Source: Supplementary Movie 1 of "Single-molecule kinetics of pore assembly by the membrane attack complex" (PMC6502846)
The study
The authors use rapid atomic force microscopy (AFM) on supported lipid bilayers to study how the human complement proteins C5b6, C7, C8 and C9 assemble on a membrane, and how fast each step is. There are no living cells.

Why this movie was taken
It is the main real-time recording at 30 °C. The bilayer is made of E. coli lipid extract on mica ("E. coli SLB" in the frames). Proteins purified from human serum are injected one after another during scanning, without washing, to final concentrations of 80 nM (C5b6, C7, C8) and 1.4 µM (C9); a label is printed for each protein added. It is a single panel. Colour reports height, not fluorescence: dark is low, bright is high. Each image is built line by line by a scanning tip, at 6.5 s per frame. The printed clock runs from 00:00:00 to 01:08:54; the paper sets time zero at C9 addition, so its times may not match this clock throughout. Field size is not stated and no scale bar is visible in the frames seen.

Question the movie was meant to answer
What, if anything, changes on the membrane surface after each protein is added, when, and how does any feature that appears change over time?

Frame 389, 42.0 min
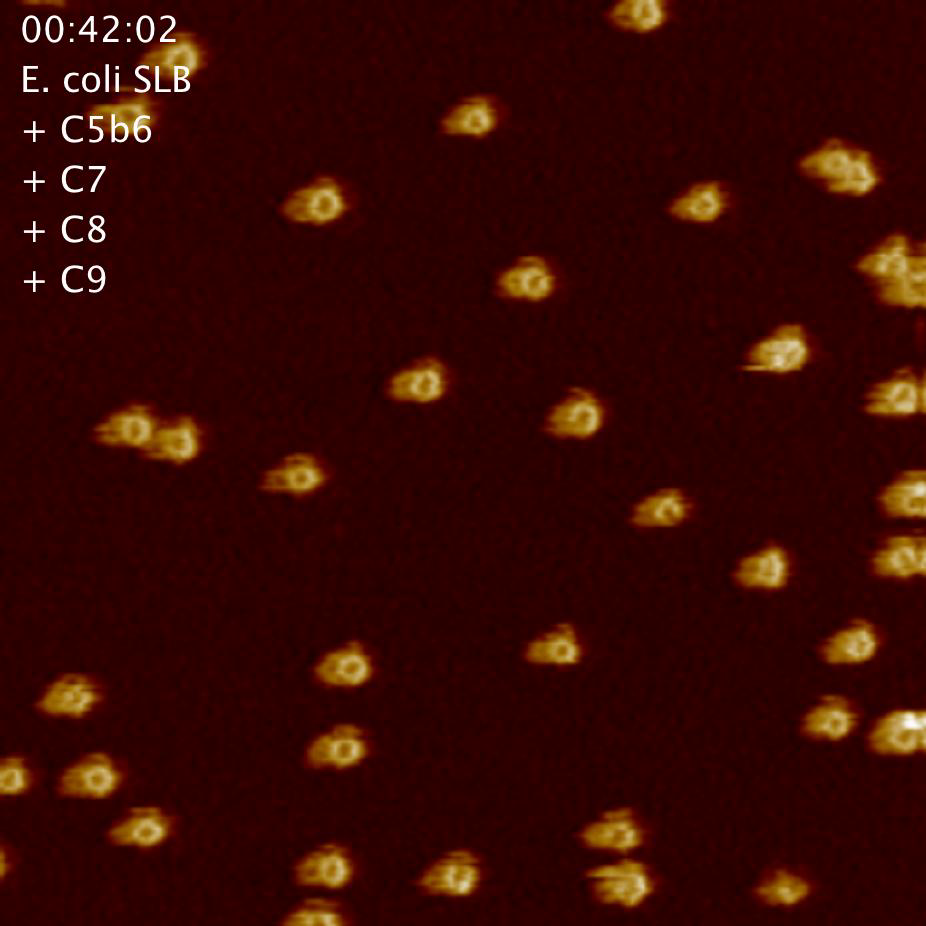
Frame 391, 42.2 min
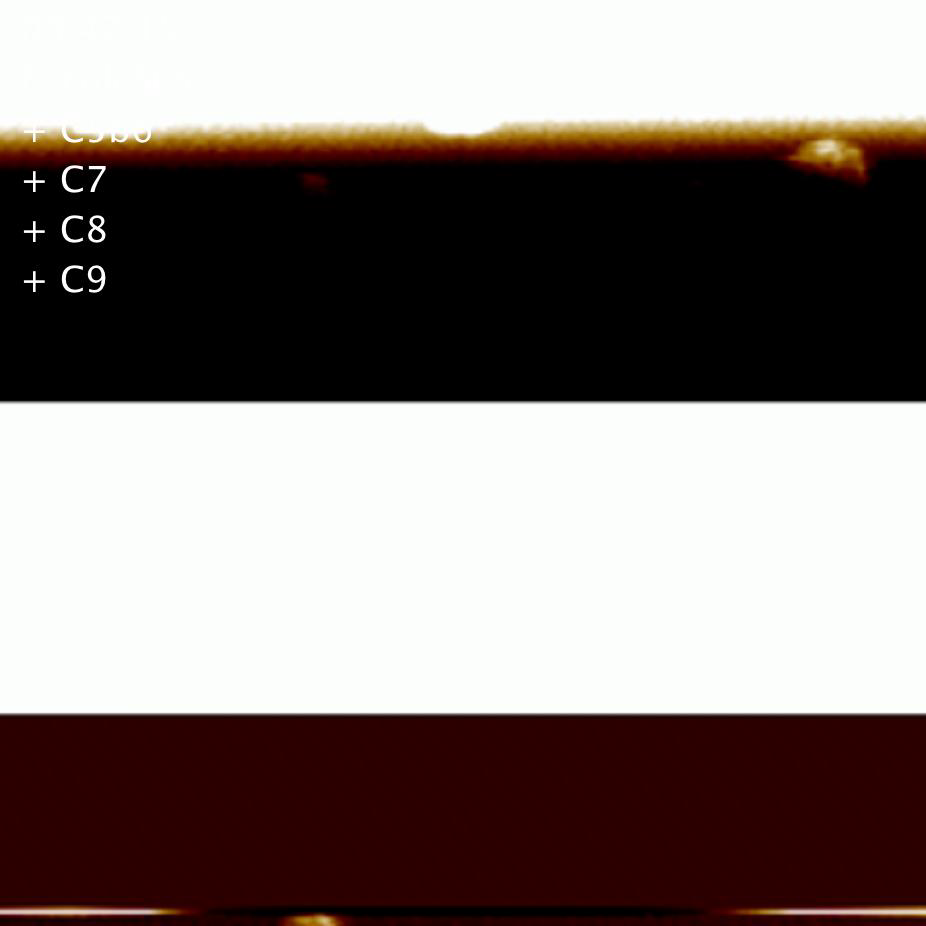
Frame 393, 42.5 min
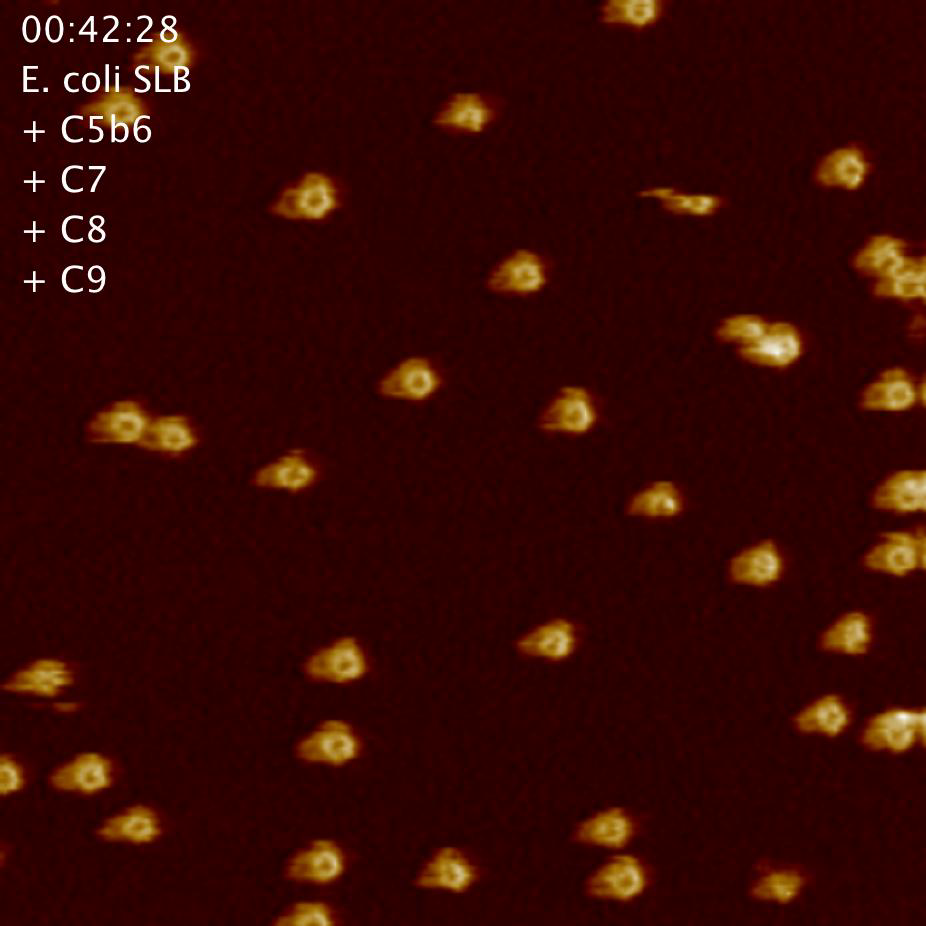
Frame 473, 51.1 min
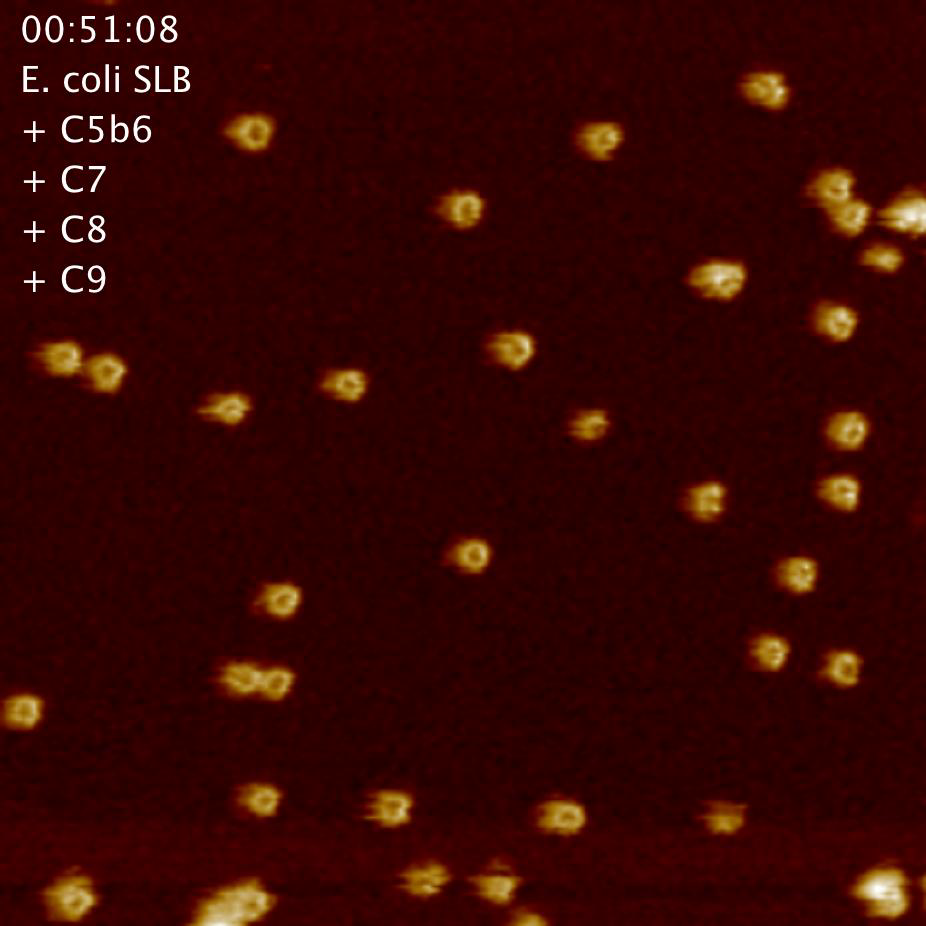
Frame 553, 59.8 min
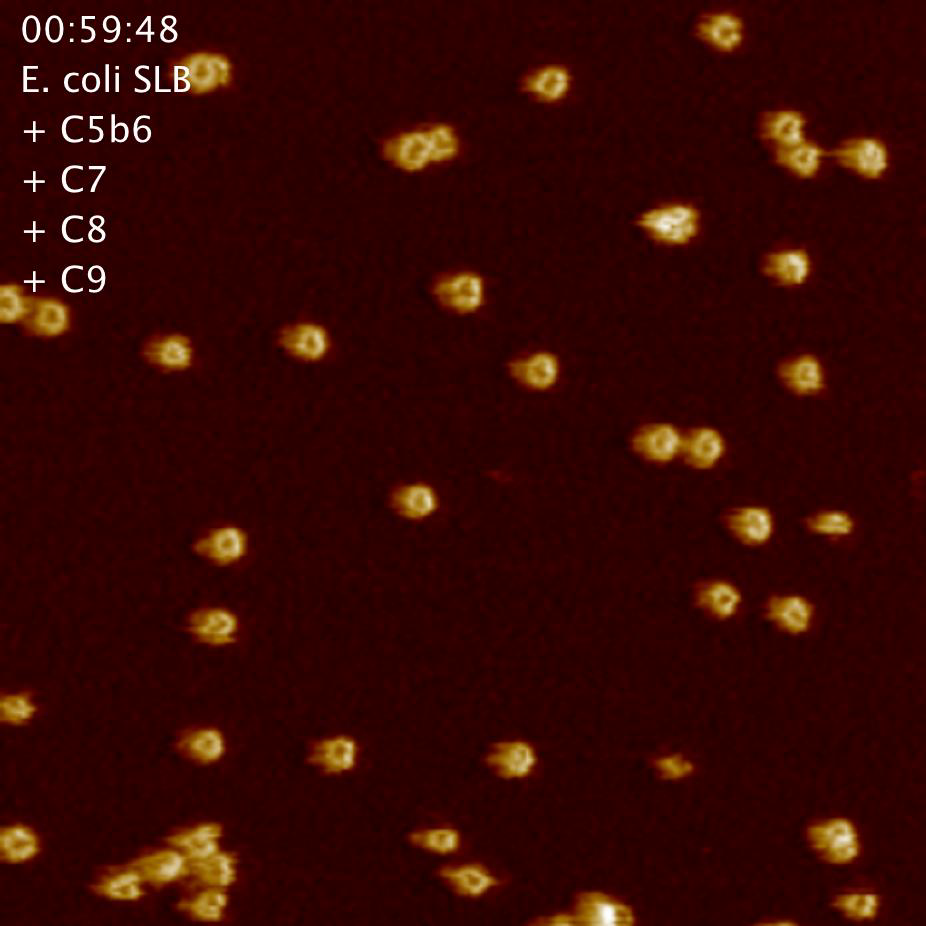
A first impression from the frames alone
A paused assembly seems to shrink before suddenly becoming a full ring. Seen: the particle is compact and fairly bright at 49 to 51 min, smaller at 53 min and only a faint streak from about 55 to 63 min. It is then ring-sized by 64.3 min at the same place. The notes call it unchanged, but the sampled frames suggest a loss of signal first. Established: inserted C9 is generally regarded as effectively irreversible, so loss of subunits would be unexpected. Inference: the intermediate may lose loosely attached C9, tilt, become more mobile or be pushed down by the tip. Alternatively, a small remnant may have been replaced by a mobile finished pore that stopped there.

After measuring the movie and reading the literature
A stalled pore that only seemed to shrink
One half-built immune pore that seemed to shrink between 50 and 63 min was mostly being drawn larger or smaller by changes in the scanning tip; it stayed unfinished for about 23 min in view and then closed into a ring in under half a minute.

The membrane attack complex closes by adding about 18 C9 proteins into a ring, and inserted C9 is thought not to leave. The first reader saw one unfinished pore apparently lose material from about 50 to 63 min and then close suddenly. A real loss would matter, so the question is whether the protein changed or the tip did.

First, what counts against an imaging explanation. A tip-dilation model over-predicted rings and under-predicted this particle. In frames matched for ring outline, the particle at 44.0-45.5 min was larger than later (+26.5 +/- 8.0 units, 7 of 8 frames). A real loss near 44-45 min therefore remains possible, at about one in five. The blunt-tip stage at 48.5-50.9 min could not be matched at all (0 of 12).

The claimed window does not show a loss. Target volume relative to three neighbouring rings runs 0.65, 0.59, 0.40, 0.59, 0.46, then 0.40-0.44 to 63.9 min. The particle was already small at 46-48 min, and tip-matched frames there differ from later ones by only -3.0 +/- 2.9 (10 of 13). It became larger at 48.5 min and fell back at 51 min, when 21 of 21 and then 20 of 21 tracked objects changed the same way. Its size steps follow the field's with a correlation of 0.90, reached by 0 of 85 time shifts. From 53 min the ratio does not fall. A blunt tip adds width to every object, so a small arc gains proportionally more than a ring; this is why the ratio misleads.

The ending is genuine. The ratio rises 0.41, 0.60, 0.91 in three sampled frames, within 26 s, while neighbours do not change. The arc lies low in the ring that replaces it, and no donor ring disappears. This speed is within the paper's spread.

What survives is the wait: one clear case in 25 long tracks, about 23 min in view, against a mean completion of 112 s and none above 300 s. A second, nearly complete particle stayed near 0.7 of ring volume for 14 min, but its completion falls soon after a tip change. The paper does not mention a pause, and its fitting might exclude one (inference). Its cause, membrane insertion and C9 number are untested. A locked C9 can stall assembly and a bacterial relative grows after insertion, but neither is this case. The other movies are too slow to test it. The claimed shrinkage is scored as an imaging artefact, with a modest single-particle residue.

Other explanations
1. Real loss over 50-63 min, as claimed: 0.03. Against: equally small at 46-48 min, no decline from 53 min, and a gain and loss at exactly the tip changes would be needed.
2. Real loss near 44-45 min: 0.2. For: tip-matched excess +26.5 +/- 8.0 (7 of 8 frames) and regression residual +24; the second partial particle fell only from 0.75 to 0.66 over the same change. Against: rings lost area in the same frames; three averaged ring measures do not describe the whole tip shape; the signal came back at 48.5 min with a blunt tip.
3. Tilt, mobility or compression of the arc changing with tip state: likely contributor, about 0.4, not exclusive. For: the dilation model under-predicts. Still an imaging effect.
4. Arrival of a finished mobile ring: 0.04. Against: intermediate frame, same place, no vanished donor.
5. Debris or remnant on which a new pore formed: 0.05. Cannot be excluded from shape.

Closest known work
Nearest: PMC6502846 (opened, source): same recording; completion mean 112 s, at most 300 s. Left as new: a partial assembly in view about 23 min before closing, n = 1.
PMC10086847 (opened): perfringolysin O complexes keep growing after insertion and do not dissociate; different protein, no comparable MAC pause in passages read.
PMC4381977 (opened): suilysin arcs trapped by monomer depletion; inserted arcs do not resume. Here C9 is stated to be in excess.
PMC6093860 (opened): locked C9 stalls MAC assembly in bulk; engineered protein.
PMC8604303 (opened): mentions arc-shaped MACs on model membranes; ensemble data.
PMC6294249 (opened): open and closed MACs of equal stoichiometry; no time course.
PMC5105056, PMC7641199 (abstracts only): tip broadening and tip convolution are known AFM effects.

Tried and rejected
Ring ratio as full tip correction: rejected, tip width adds rather than multiplies. Whole-image drift correction left about 20 px error, so the target was tracked by its own centroid and checked against its row neighbour. Tip-dilation transfer: failed its own ring control (over-predicted), reported as a limit. Tip-only regression: R2 0.59, 0.72 with time; slope -1.4 units/min overall, so it goes against a flat size for the whole period; -0.10 after 45.6 min. Tip matching: against me before 45.5 min, for me at 45.7-48.3 min. Donor search: none. Survey: five late tracks had smoothed ratios below 0.8 for over 3 min; two were clipped by the label mask, one lasted 3.0 min. Early survey (frames 159-341, 25 tracks of at least 12 sampled frames): no run below 72% longer than 3.7 min. Particles under labels not measured.

